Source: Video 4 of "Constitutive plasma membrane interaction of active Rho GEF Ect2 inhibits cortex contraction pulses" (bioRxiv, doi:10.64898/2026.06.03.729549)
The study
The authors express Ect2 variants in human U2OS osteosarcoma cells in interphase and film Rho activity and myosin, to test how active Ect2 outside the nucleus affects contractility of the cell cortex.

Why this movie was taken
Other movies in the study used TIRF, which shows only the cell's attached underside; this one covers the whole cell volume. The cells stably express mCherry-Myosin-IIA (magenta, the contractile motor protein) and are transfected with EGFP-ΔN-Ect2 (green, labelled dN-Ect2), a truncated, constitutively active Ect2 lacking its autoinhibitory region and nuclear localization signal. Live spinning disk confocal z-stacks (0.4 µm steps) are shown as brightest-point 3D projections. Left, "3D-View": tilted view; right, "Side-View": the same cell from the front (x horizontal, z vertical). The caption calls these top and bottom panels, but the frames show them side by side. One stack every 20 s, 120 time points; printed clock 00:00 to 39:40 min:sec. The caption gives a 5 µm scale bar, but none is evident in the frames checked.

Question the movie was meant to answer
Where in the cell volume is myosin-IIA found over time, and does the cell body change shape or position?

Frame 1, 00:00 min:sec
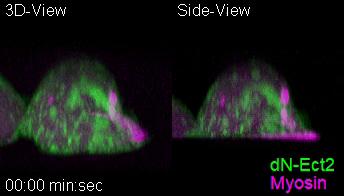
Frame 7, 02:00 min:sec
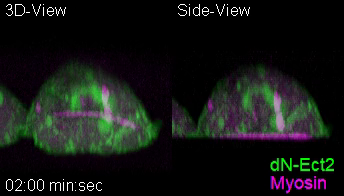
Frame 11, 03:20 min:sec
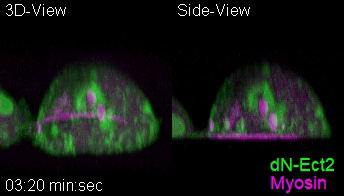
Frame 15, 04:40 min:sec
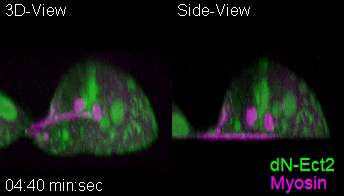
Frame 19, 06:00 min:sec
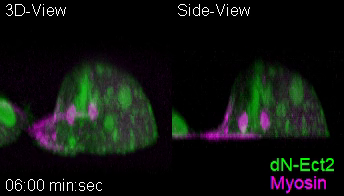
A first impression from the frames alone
One contractile zone circles the cell base in a constant direction for over two laps. Seen: myosin passes from the side away from the neighbour along the far margin, over the neighbour-facing side, back along the near margin, and repeats the same order without reversal, splitting into two zones or global contraction. Earlier notes put the period near 18-19 minutes. Inference: this is a rotating wave trapped on a ring-shaped excitable margin, not independent pulses. One-way travel needs broken symmetry, with a refractory sector behind the zone; whether the direction is chance or a fixed cell handedness is open. Such a slow, sustained circuit in an interphase cell is unusual, and the background does not explain it.

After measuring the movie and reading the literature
A contraction wave circles the cell's base
In a cell carrying an overactive Rho activator, one broad band of the motor protein myosin travels round the attached edge in a constant direction about every 19 minutes for two laps; the authors already report this circling, and their movies show that not every cell circles in the same sense.

Three things could not be tested: what drives the wave (no perturbation is shown), whether cells have a preferred direction (too few cells), and whether the zone ever splits in the far sector, which bright myosin bodies obscure.

The observation itself holds. Unwrapping the basal margin gives diagonal bands: one broad myosin zone passes from the right side along the far margin, over the neighbour-facing side and back along the near margin, then repeats. Phase advances 2.04 laps in 39.7 min, about 19 min per lap, with every 1-min step in the same direction. Rise times shift gradually with angle on both laps over the resolved margin, as a moving front would.

Among the nine cells scored as dN-Ect2, five circle by the same criteria; four do not. None of three EGFP cells, one GEF-H1 cell or one dPBC cell circles. The cells are the authors' examples and my criteria were set afterwards, so this is no frequency estimate. Permutation p values alone also passed some controls and do not discriminate. TIRF repeats rule out a 3D-projection artefact.

Direction is constant within each of the five but not the same across them: three clockwise, two anticlockwise on screen. Mirrored optics could affect comparison between movies. Within the main movie, however, the visible arc of the neighbour rises in the opposite sense on both laps, although its peak times are not ordered. I therefore favour direction set by chance over fixed handedness, without proof. That the pair is coupled is a guess from one partly visible pair; the Movie 1 pair gives no support.

'Trapped on a ring-shaped margin' fits some cells only. In Movie 6 the pattern covers about half the basal face and sweeps about a near-central phase defect; Movie 3 is rim-weighted. Excitability and a refractory sector remain inferences, since graded oscillators would look alike. The body rocks with a similar period, leaning away from the bright side; the authors read this as a consequence of anisotropic contraction.

The source paper already reports the phenomenon: it names the circumferential movement, draws arrows on this very cell in Fig. 3F, plots rocking in Fig. 3G and shows further cells in Figs 1D, 3A and Supplementary Fig. 3. I found no direction score, angle-time map or mention of opposite senses. Ect2-dependent Rho spirals are known in frog oocytes. The finding is real but reported. The small remainder is mixed direction, which scoring the authors' 8 spinning-disk and 26 three-colour cells could settle.

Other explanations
1. Stationary sites switching in sequence, about 5%: graded rise times argue against; the unresolved far sector leaves a gap.
2. Phase-graded oscillators rather than an excitable wave: not separable here; no reset or annihilation is seen. I give this about 35% among wave mechanisms.
3. Body rocking as the cause, about 10%: the body rocks with a similar period, but order of cause is untested; TIRF Rho sensor also rotates. Rocking as consequence is the authors' reading.
4. Projection or display artefact, under 3%: four TIRF cells repeat it.
5. Fixed handedness, about 20%: against, opposite senses (3 and 2 of 5, plus neighbour); for, 3 of 4 TIRF cells agree, and the fourth (Movie 5) could be from a mirrored optical path. The in-movie neighbour is then the main evidence, from a partial view.
6. Neighbour contact sets direction or timing, open: one pair only; the touching pair in Movie 1 does not match, as its left cell does not circle (67% consistent, modulation 0.055).

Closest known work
Nearest: the source preprint (opened), same cell and same circling; left as new are only the lap measurement, mixed senses (3 and 2 of 5 cells) and the partial counter-rotating neighbour.
PMC9206115 (passages read): Ect2 lacking its NLS with RGA-3/4 gives Rho spiral waves in frog oocytes, and its model describes phase defects of both charges. Same: extranuclear Ect2, rotating Rho waves. Differs: large cortex, many cores, strong waves need RGA-3/4.
PMC8982894 (passages read): contraction waves travel round mouse blastomeres, period 80-150 s; much faster, embryonic.
PMC7929972 (passages read): modelled GTPase spiral waves in cell-shaped domains; theory.
PMC7380942 (opened; term search only): no circling passage returned.
PMC7710677, PMC11966648: abstracts only; GEF-H1-Rho-myosin network, pulses.
PMC5716289: id from memory, not in the open collection, unread.

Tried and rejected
Time-shift null for laps: aliases to whole laps, so it failed circling cells (p up to 0.49) and was dropped. Sector-permutation p alone: not specific, since Movie 1 EGFP (0.010), Movie 1 panel 2 (0.010), Movie 7 EGFP (0.020), GEF-H1 and dPBC (0.005 each) also pass; circling is therefore judged by laps, step consistency and one-way power together. Lap total alone also fails: quiet Movie 3 cell 1 drifts -1.48 laps with 56% consistency. Criteria were set after seeing the data. Ray tracing of the neighbour mixed in the main cell; replaced by fixed boxes. Absolute handedness and speed in micrometres not claimed. Far-sector splitting unsettled. Movie 2 could not be opened.

